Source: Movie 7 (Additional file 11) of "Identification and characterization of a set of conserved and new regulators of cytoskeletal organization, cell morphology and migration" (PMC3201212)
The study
The authors chose genes from a genome-wide RNAi morphology screen in Drosophila S2R+ cells, knocked down the human counterparts with siRNA pools in cultured human cells, and examined cell shape, the cytoskeleton and migration.

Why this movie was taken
It is one of a set of scratch-wound movies, one for each of seven genes picked for closer study plus a non-targeting siRNA control (Movie 1). Here PC3 human prostate carcinoma cells, which normally grow and migrate as single cells without strong cell-cell adhesions, received a pool of four siRNAs against FAM40B. They were grown in a 96-well plate, and 72 h after transfection a wound was scratched in the centre of the monolayer with a micropipette tip, followed by two washes. Single panel, phase contrast, 10x objective, no fluorescent marker. Images were taken every 30 min for 16 h (the file has 32 frames); no clock or scale bar is visible in the frames supplied.

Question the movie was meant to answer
How do cells depleted of FAM40B behave at and beyond the edges of a scratch wound, in shape, contact with neighbours and movement?

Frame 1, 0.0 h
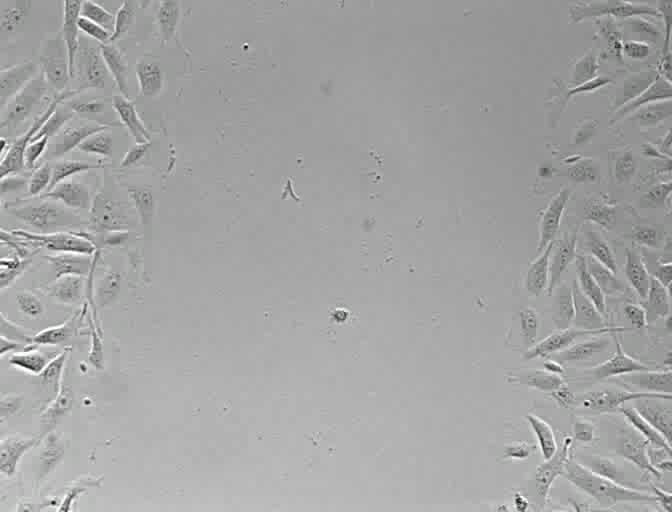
PC3 carcinoma cells line the two margins of a fresh scratch, and the space between them is almost cell-free, with only fragments and one small rounded body that may be a cell left by the scratch. Cells normally enter such space by pushing out actin-rich lamellipodia, gripping the substrate through integrins, and pulling in the rear by actomyosin contraction. PC3 cells adhere weakly to each other, so they usually cross as individuals rather than as a sheet.

FAM40B (STRIP2) belongs to the STRIPAK complex, in which the phosphatase PP2A is held close to MST-family kinases. In other work this complex has been linked to control of actomyosin contractility, so its depletion could upset the balance between protrusion, adhesion and tail retraction. The movie tests this in cells 72 h after siRNA transfection.

At this moment the margins are loose and uneven. Flat, well-spread cells sit among spindle-shaped ones, and in the close-up a very long, thin process runs along the wound edge between cell bodies, perhaps a tail that has not retracted. Many cells lie parallel to the edge or point away from it, so no common polarity toward the gap is evident. One frame cannot separate the effect of depletion from normal PC3 variety or scratch damage.

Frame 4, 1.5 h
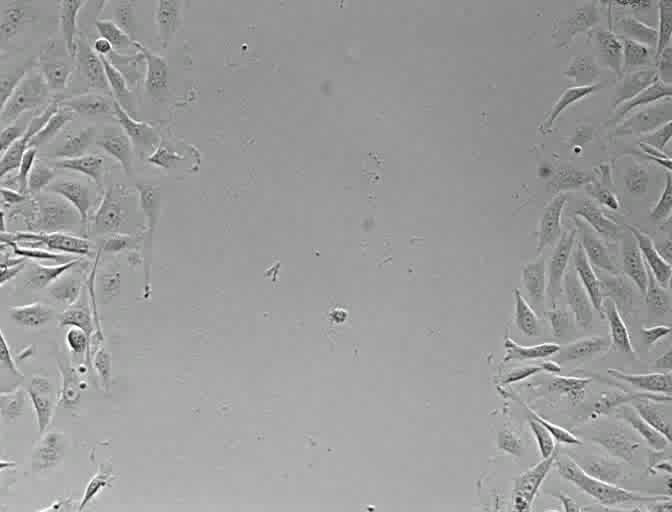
Cells at the wound margin are starting to polarise, but protrusion is running ahead of body movement, so the gap has barely narrowed. At the left margin one cell pushes a broad, thin lamella into the free space. The beaded arc ahead of it advances steadily as the body follows, so that arc, present from the start, was probably this cell's ruffling edge rather than a fragment. Such an edge is normally driven by Arp2/3-dependent actin assembly.

Just below it, a neighbour fails to advance. It draws out a process along the wound edge that thins to a thread with a dense, knobbed tip, while the body hardly moves. The tip probably stays anchored by adhesions that contraction does not release. The long process seen earlier also persists, which fits slow retraction, though without the control this cannot be assigned to FAM40B loss.

Opposite, several cells now point narrow or fan-shaped fronts into the gap individually. Two left-side cells have rounded up, perhaps for mitosis or through detachment.

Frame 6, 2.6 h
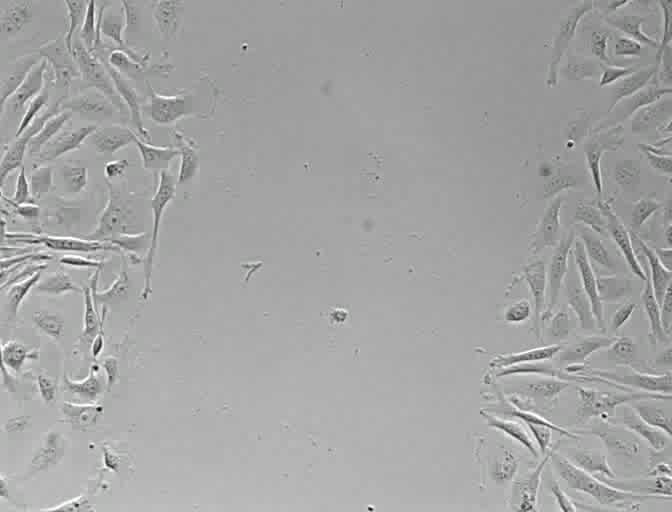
Margin cells are moving independently, and the lead can pass from one to another. The left-margin cell whose lamella led has lost its broad front and narrowed, while the neighbour just above has opened a wide, thin lamella with a beaded rim, probably a ruffling edge, and its body has shifted gapward. Local gain and loss of actin-driven protrusion would explain this.

The trailing cell's knobbed tip has stayed in place as its body narrowed into a spindle and edged away, which strengthens the case for an anchored tail under tension. The other long process has now broken up or shortened, so not all tails are permanent.

Opposite, several fronts edge into the gap side by side, yet one spindle cell higher up has pulled back among its neighbours, and one flat cell at the rim has contracted into a compact, refractile body, so behaviour is not uniform.

Of the two rounded left-side cells, the lower has respread without a clear daughter pair; the upper is still compact but has pushed out a ruffled process toward the gap. Both make transient partial detachment likelier than mitosis. Without the control, none of this can be assigned to FAM40B loss.

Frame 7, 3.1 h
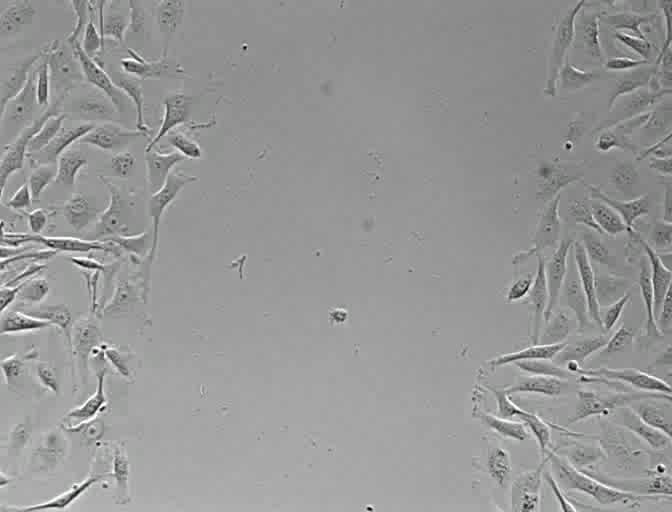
Margin cells keep switching between protruding and pulling in, so their activity still adds little net closure. The upper left-margin cell that had just opened a wide lamella has lost it. Its front is now a narrow process with a ruffled tip, and its body has lengthened obliquely, with a tapered rear. A broad front has thus failed to last in two neighbouring cells, which suggests that protrusions form readily but are poorly stabilised, perhaps by weak adhesion or excess contraction.

The long-tailed cell below has started to polarise toward the gap, spreading a pointed lamella from the end opposite its tail. The tail has thinned, and its dense knob is no longer distinct. The anchor may be giving way, but a flat neighbour now spreads close to the tail's far end and may obscure it, so full retraction is not shown.

Opposite, one cell extends a curved foot into the gap, while a thin process lower down has withdrawn. Without the control, this turnover cannot be assigned to FAM40B loss.

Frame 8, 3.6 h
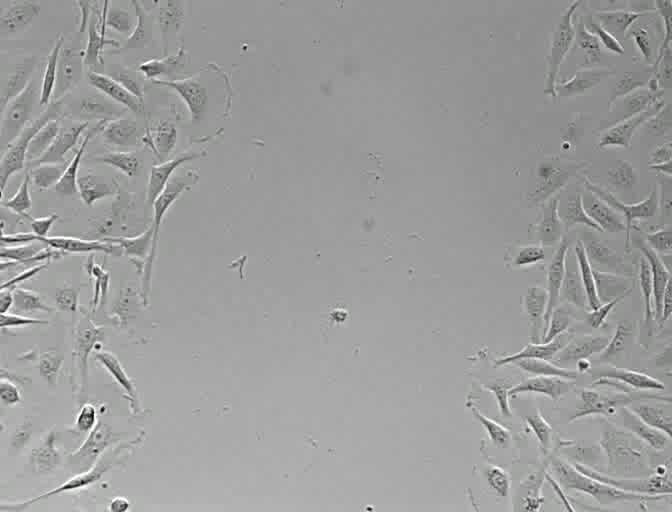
Protrusion is still turning over faster than the cells advance, but a collapsed front is not necessarily final. Near the upper left margin a cell, probably the one that had just lost its lamella, faces the gap with a wide, thin fan and a tapered rear. The neighbour below now bears the narrow, ruffle-tipped process, though crowding makes these identities uncertain. Such reopening suggests that actin assembly remains competent while stabilising the front is harder.

The long-tailed cell broadens its leading end, yet its tail still reaches nearly the same point with a distinct tip. This corrects my suggestion that the anchor was giving way: rear release still lags.

Lower down, one spindle cell elongates gapward and another sends a lamella forward, while two spread cells appear to have rounded up, withdrawing their processes. That could be mitotic entry or detachment; no division is visible.

Opposite, the curved foot has gone and a broad lower front has narrowed to a point, while a process above has lengthened.

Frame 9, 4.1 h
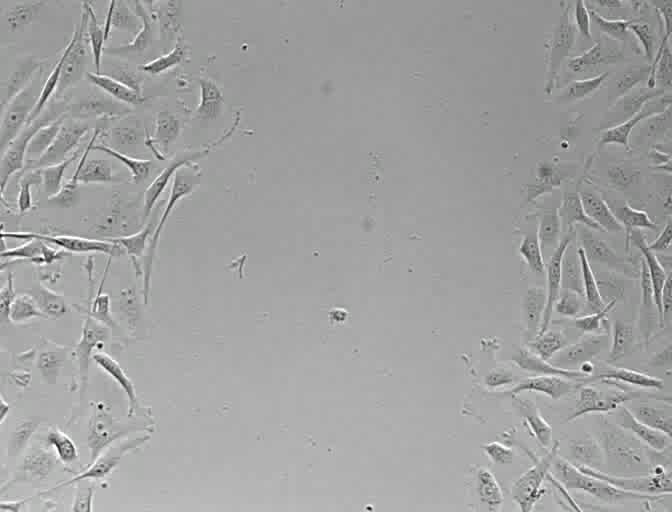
A margin cell has now gone through more of the migration cycle, pulling in its rear as its body moves forward. The upper left cell with the wide fan has shifted gapward and become compact. Its tapered rear and its fan are both gone, so contraction and rear release can work here, but the front was again not kept.

The neighbour just below has instead lengthened its narrow process well into the gap while its body lags. The long-tailed cell also still has its tail, tip in nearly the same place, so rear release differs between neighbours. Deeper in, a contracted cell has shifted away from a horizontal spindle cell, drawing out a straight thread toward it, probably a retraction fibre or lingering contact.

The two cells that had rounded up no longer appear round; with no clear daughter pair, respreading seems likelier than division, though their identities are uncertain.

Opposite, one long front has collapsed while a beaded arc ahead of a flat cell suggests a broad lamella. Net closure remains slight.

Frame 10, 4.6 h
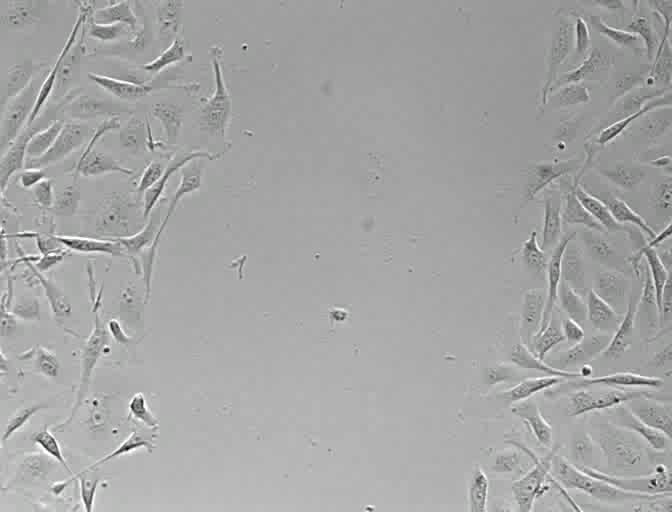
Margin cells are now moving their bodies more than their leading edges, because contraction at the rear is catching up with earlier protrusion. At the lower left, a cell with a broad lamella shifts its body into it while the ruffled edge holds nearly the same position, drawing out a thin tail with a thickened end. The spindle cell just above appears to have collapsed into a compact body at its gapward end, probably after abrupt rear release, though the half-hour interval leaves that identity uncertain.

Higher up, the cell that had become compact has extended a long process parallel to the wound edge, so it repolarised without committing to the gap. Its lower neighbour has shortened its leading process, while a spindle cell behind sends a new one gapward. The long-tailed cell's tail tip stays anchored.

Opposite, the beaded arc has largely disappeared, so that broad lamella also seems not to have lasted. Closure remains slight, and attributing this turnover to FAM40B loss still requires the control.

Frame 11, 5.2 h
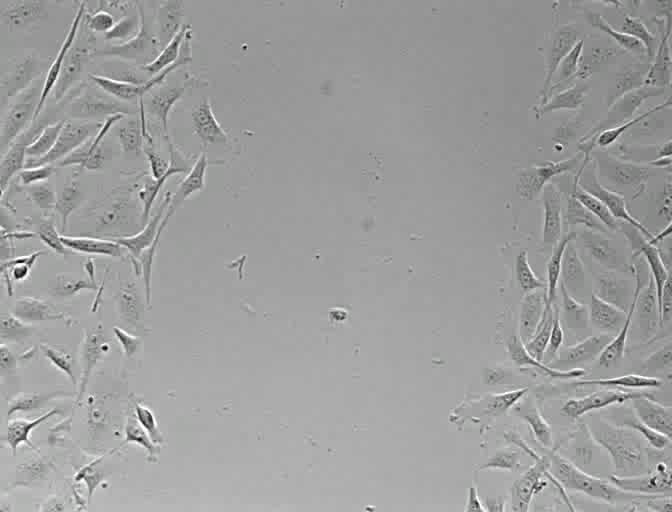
Protrusion on the opposite, lower margin has now outpaced collapse. One cell there has spread a large, thin fan with a ruffled rim well into the gap, its tapered body drawn in behind. Faint beads lay near this rim half an hour ago, so if this is the beaded arc's cell, my reading that its lamella had not lasted was premature. It may have persisted too thin for phase contrast.

On the left, contraction dominates. The upper cell has pulled in its long edge-parallel process and shifted the other way as a compact wedge, so that repolarisation was brief. At the lower left, the broad-fronted cell has shortened near its ruffled edge while its tail thins to a thread, so the body is still catching up with a stalled front. A small compact cell above has respread a gapward lamella.

The long-tailed cell's tip remains anchored. Two other cells have rounded up, from either mitosis or partial detachment. Closure remains slight, and no effect of FAM40B loss can be isolated here.

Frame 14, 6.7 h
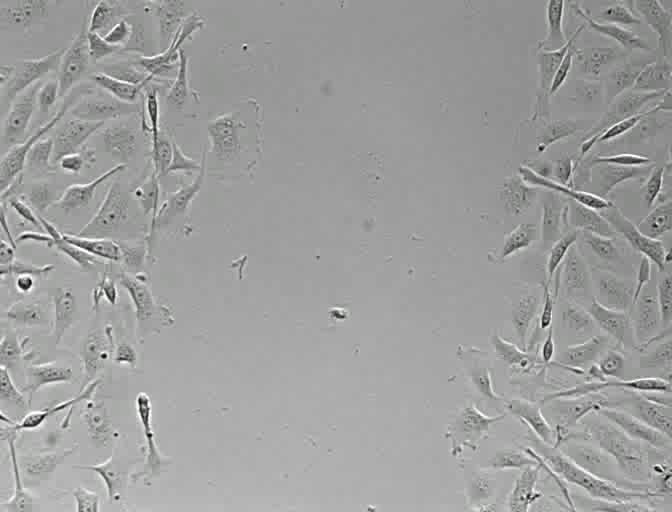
Front and rear are now coupled well enough in a few margin cells for real advance into the gap. The compact upper left-margin cell reopened a ruffled front, enlarged it while drawing out a rear process, then retracted that process as its body moved forward. It now sits largely free of its neighbours, ringed on its gapward side by a wide, thin lamella, as expected of weakly cohesive PC3 cells.

The long-tailed cell has finally released its rear: its tail shortened stepwise as the body flattened. The anchor was therefore slow to yield, not permanent, probably through gradual adhesion turnover under tension.

Lower down, a spindle cell snapped its rear into a club-shaped body behind a small fan. Opposite, the large lower fan kept roughly the same reach while its body moved in, so some fronts do persist.

One rounded left cell remains round; the upper one has respread or divided among crowded neighbours. Without the control, none of this isolates FAM40B loss.

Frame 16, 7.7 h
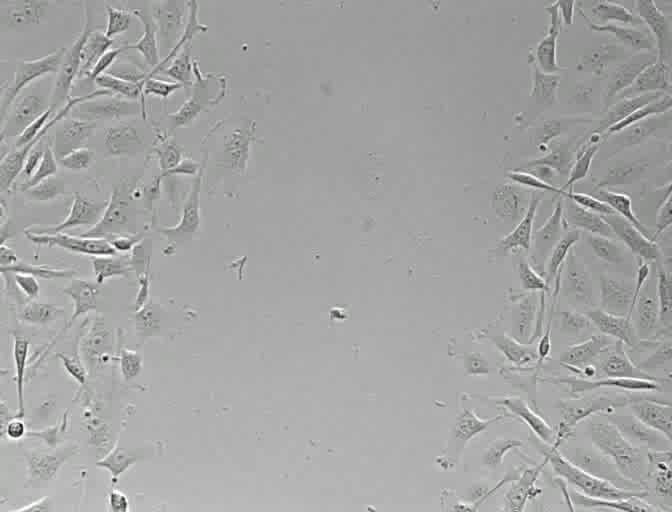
Margin cells are mainly converting existing protrusions into body movement, with fronts that still vary in how long they last. The isolated upper left cell has moved its body into its wide lamella, but the rim drew back toward it rather than advancing and a thin process now trails behind. It covered ground, probably through contraction against adhesions at the front.

The formerly long-tailed cell opened a ruffled fan and lost most of it within the hour, so releasing its rear did not make its front stable. Lower down, a neighbour kept its ruffled edge moving gapward as its flat body followed, while a new fan opened at the upper margin. Opposite, one flat cell pulled its tapered rear in behind a broad front.

The left-side cell that stayed round has respread as a single polygonal cell with no visible daughter, favouring partial detachment over mitosis. Two other round or compact cells near the lower left have uncertain origins. The gap remains wide, and a FAM40B effect cannot be isolated here.

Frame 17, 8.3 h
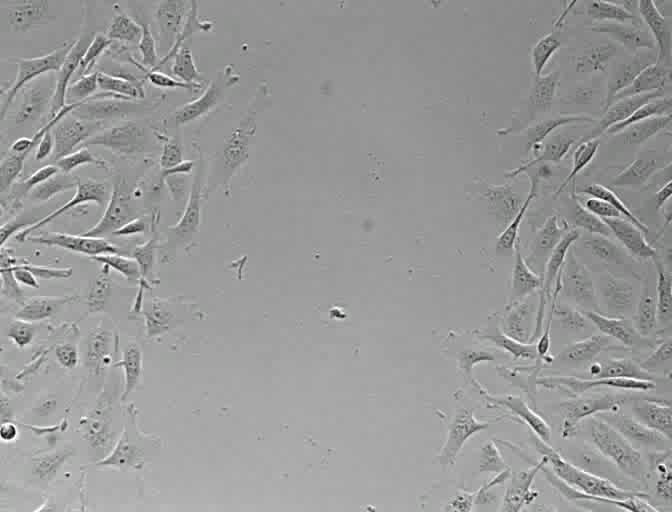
Contraction and elongation dominate this interval, and several margin cells have lost a broad front without gaining ground. The isolated upper left cell has exchanged its wide lamella for a long, oblique spindle, with one narrow process extended mostly along the gap and a tail opposite, while its body has hardly shifted. Its neighbour's new fan has collapsed too, leaving a single process with a knobbed tip. Actin assembly is probably being confined to narrower sites as contractility narrows the cell.

Behind the lower left margin, a cell with a long tail has apparently snapped into a compact body away from its anchor, so rear release can be abrupt even where fronts are unstable. The lower neighbour keeps its ruffled edge.

Opposite, a gapward spindle cell appears to have withdrawn into an ovoid body and another has traded a fan for a spindle, while a flat cell nearby spreads a thin lamella into the gap. Despite this turnover, about a quarter of the original cell-free area is now covered, so intermittent single-cell moves do add up. Without the control this pattern cannot be assigned to FAM40B loss.

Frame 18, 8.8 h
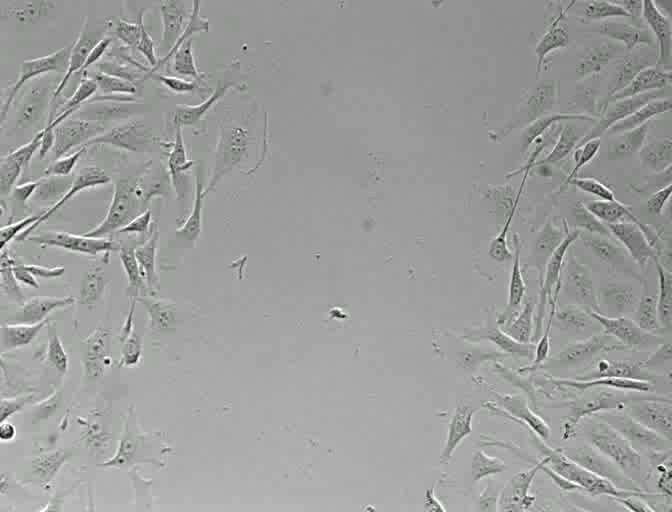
Protrusion has recovered quickly in the isolated upper left cell, which shows again that these cells lose the arrangement of the front rather than the capacity to make one. Within half an hour its narrow spindle has respread into a broad lamella with a curved, ruffled rim, probably by renewed Arp2/3-driven actin assembly, while its tail still reaches back to the neighbour below and the body has hardly moved. That neighbour, the formerly long-tailed cell, has slid its body along the wound edge and narrowed behind it, so it travels without closing the gap.

Opposite, one margin cell has packed its body into its gapward end, leaving a very long, straight process behind; crossing neighbours may exaggerate its length, but rear release again lags. The large lower fan has narrowed to a spindle, whereas a flat cell just above keeps a thin, ruffled front. Behind the lower left margin, compact cells have respread or become pointed. The covered share of the gap did not grow in this half hour, and no FAM40B effect can be isolated without the control.

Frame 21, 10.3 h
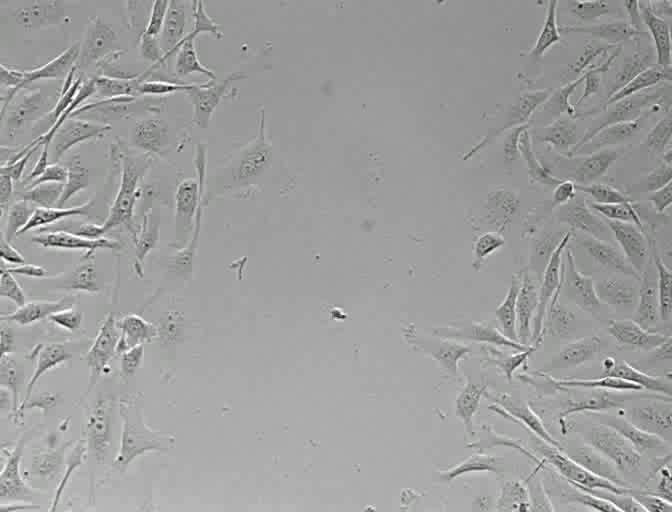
Rear release is only partial in the leading cells, even where a body moves on. The isolated upper left cell narrowed to a teardrop with a long process at the end opposite its tail, then respread a broad lamella obliquely into the gap, leaving that process behind. Its tail toward the neighbour lost its sharp outline, but faint, flattened material still lies along the same path, so detachment is not shown. It swapped front for rear along the wound axis while gaining some ground, so polarity stays easy to reset.

Its neighbour, the formerly long-tailed cell, keeps moving along the edge. Its new tail's far end holds nearly still as the body flattens away, so slow adhesion release recurs in this cell.

Opposite, the cell with the very long process lost most of it within half an hour, apparently as it parted midway, and became a compact wedge; a short thread still runs from it to the flat cell behind. Below it, a ruffled front advanced steadily, showing that sustained protrusion is possible, whereas the lower left ruffled edge stalled. One cell deeper in has rounded up, through contraction or mitosis. The gap remains wide, and no FAM40B effect can be isolated.

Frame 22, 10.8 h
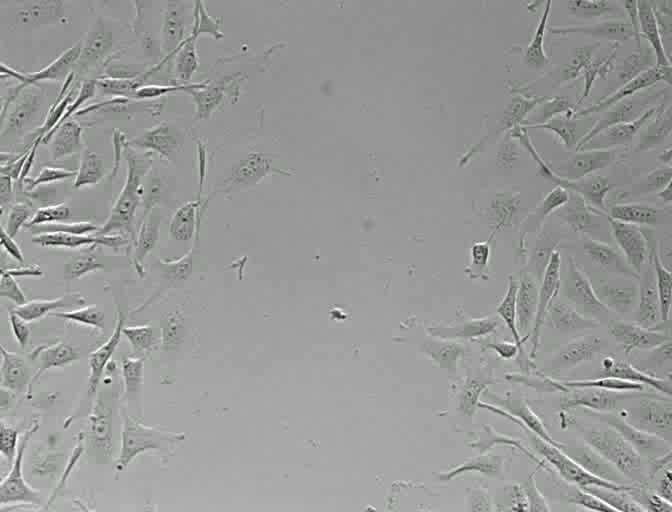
Margin cells are again trading broad fronts for narrow ones, so little ground is gained. The isolated upper left cell has lost most of the wide lamella it had just rebuilt and now points a single short process into the gap. The process it left behind has faded to a faint remnant, while a thin strand still reaches back toward its neighbour. Its polarity now faces the gap, but with a much smaller front. That neighbour, the formerly long-tailed cell, keeps its edge-parallel tail, and its sharper, concave border suggests rising tension.

Behind the lower left margin, three clustered cells have pulled apart into a spindle and two tapered cells, consistent with weak PC3 cohesion. The stalled cell below has sharpened its front, and its tip has crept gapward.

Opposite, the cell that had rounded up now appears elongated with a long process, favouring contraction over mitosis. Ruffled rims lower down have broadened and edged forward, so that margin sustains protrusion better here. Without the control, none of this isolates FAM40B loss.

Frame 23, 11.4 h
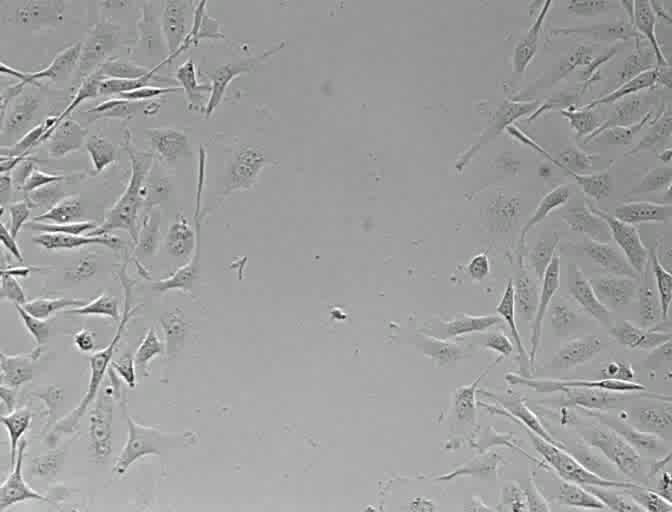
Contraction is narrowing or rounding several cells, while a few fronts keep advancing. The uppermost left-margin cell has drawn its broad fan into a spindle but kept its gapward reach, so its tip probably stayed attached while the sides pulled in. The isolated cell below has lost its short process and flattened with hardly any displacement, as its polarity weakens again.

The formerly long-tailed cell has lost the thin process below its body, yet its tail along the wound edge remains anchored and taut, so adhesions yield unevenly within one cell. Behind the lower margin, a tapered cell has probably rounded up, through detachment or mitotic entry, and two neighbours have become compact. The stalled cell nearby has rebuilt a small ruffled front and crept forward.

Opposite, the compact wedge has withdrawn its remaining process and rounded, while a spindle cell above has moved its body toward its extended tip. At the lowest edge, a nucleus-containing body now sits behind the beaded rim, supporting its reading as a thin lamella. The gap remains wide.

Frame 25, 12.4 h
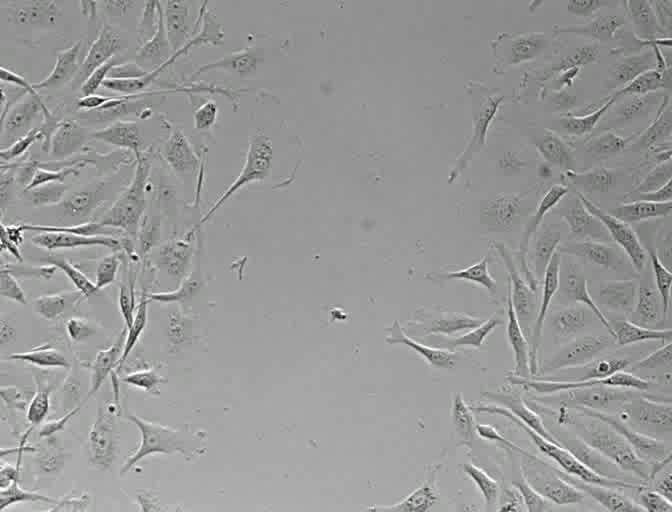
Polarity has returned to the isolated upper left cell, and this time it gains ground. From its flattened state it spread a wide, thin lamella gapward, then drew its body into a pear shape behind the curved, ruffled rim. Its rear is now a straight tail reaching back to the neighbour below, so front adhesions probably bear contraction while the rear still holds. That neighbour keeps its edge-parallel tail, thinner now.

Contraction is again reversible. Opposite, the rounded former wedge respread and points a process gapward with no visible daughter. Behind the lower left margin, a compact cell rounded and then opened a ruffled gapward front. The earlier rounded cell nearby is no longer recognisable among rearranged spindles, so division cannot be excluded there.

On the opposite margin, a lower flat front condensed into a fork-tipped process while keeping much of its reach, and the lowest beaded lamella narrowed. Higher up, a spindle cell spread flat. The gap remains wide; without the control, none of this isolates FAM40B loss.

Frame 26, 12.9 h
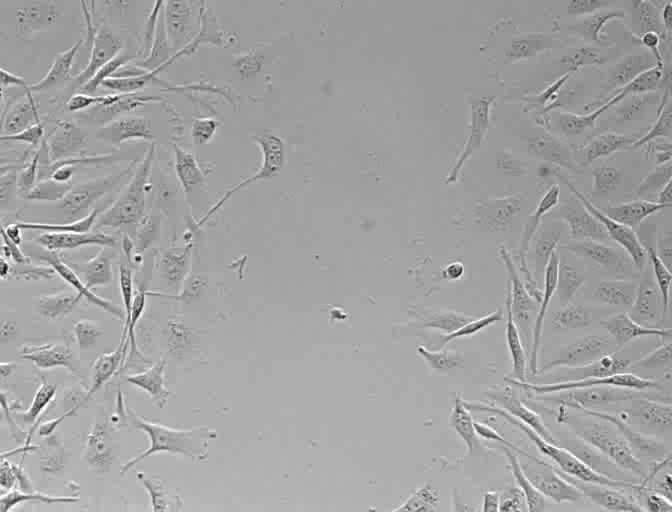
Contraction again outruns protrusion, and several fronts that had gained ground withdraw. The isolated upper left cell has lost its wide lamella and packed its body into a compact, blunt-ended shape slightly further gapward. Its tail stays attached near the neighbour below but is longer and thinner, so the body advances against a rear that has not released.

That neighbour's edge-parallel tail is no longer seen, and a small dense knob lies near its former base. This fits abrupt adhesion release and recoil, though another cell now lies where the tail ran. Just below, a thick process has thinned to a thread as its cell shifts slightly gapward.

Opposite, the former wedge has pulled in its pointed process and rounded again, somewhat further into the gap. Since it respread without a daughter before, repeated contraction or weak adhesion is likelier than mitosis, though division remains possible. The fork-tipped front below has lost much of its reach. At the lower left, by contrast, two cells have kept or broadened their gapward fronts.

Far behind the left margin, a body that had turned dark and knobbly is now accompanied by several small, round refractile bodies, probably a cell dying and fragmenting. The gap remains wide.

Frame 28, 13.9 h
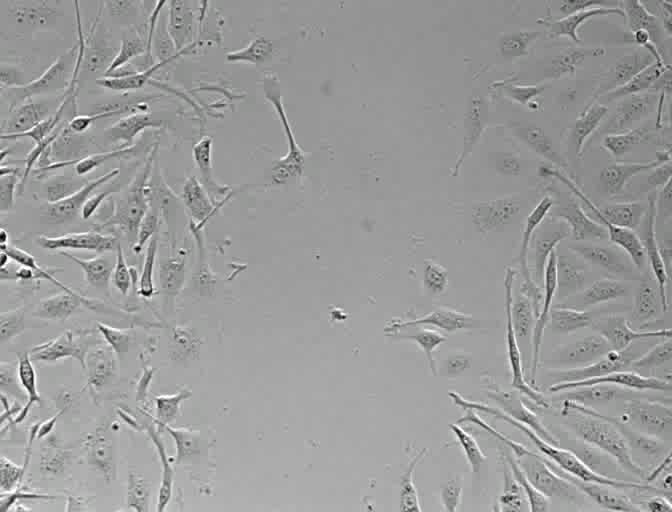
The isolated upper left cell has reset its polarity along the wound, which costs it further advance into the gap. It first stretched a fan-tipped process parallel to the margin, then shifted its nucleus-containing body to the opposite end, leaving a long, taut bridge between two spread ends. Both ends probably hold adhesions under tension. Its old tail has thinned to a faint thread near the body, while a thicker strand remains by the neighbour, so release there is incomplete.

Opposite, the rounded former wedge has flattened again as a single cell, making repeated contraction or partial detachment more likely than the mitosis I left open. Just below, a spindle cell collapsed into a compact body, and within the next half hour that cell or its flat neighbour regained gapward processes.

Behind the left margin, two crossed spindle cells lost their long lower processes, one becoming club-shaped, consistent with rapid recoil. The lower left broad front shrank. The gap remains wide, and no FAM40B effect can be isolated.

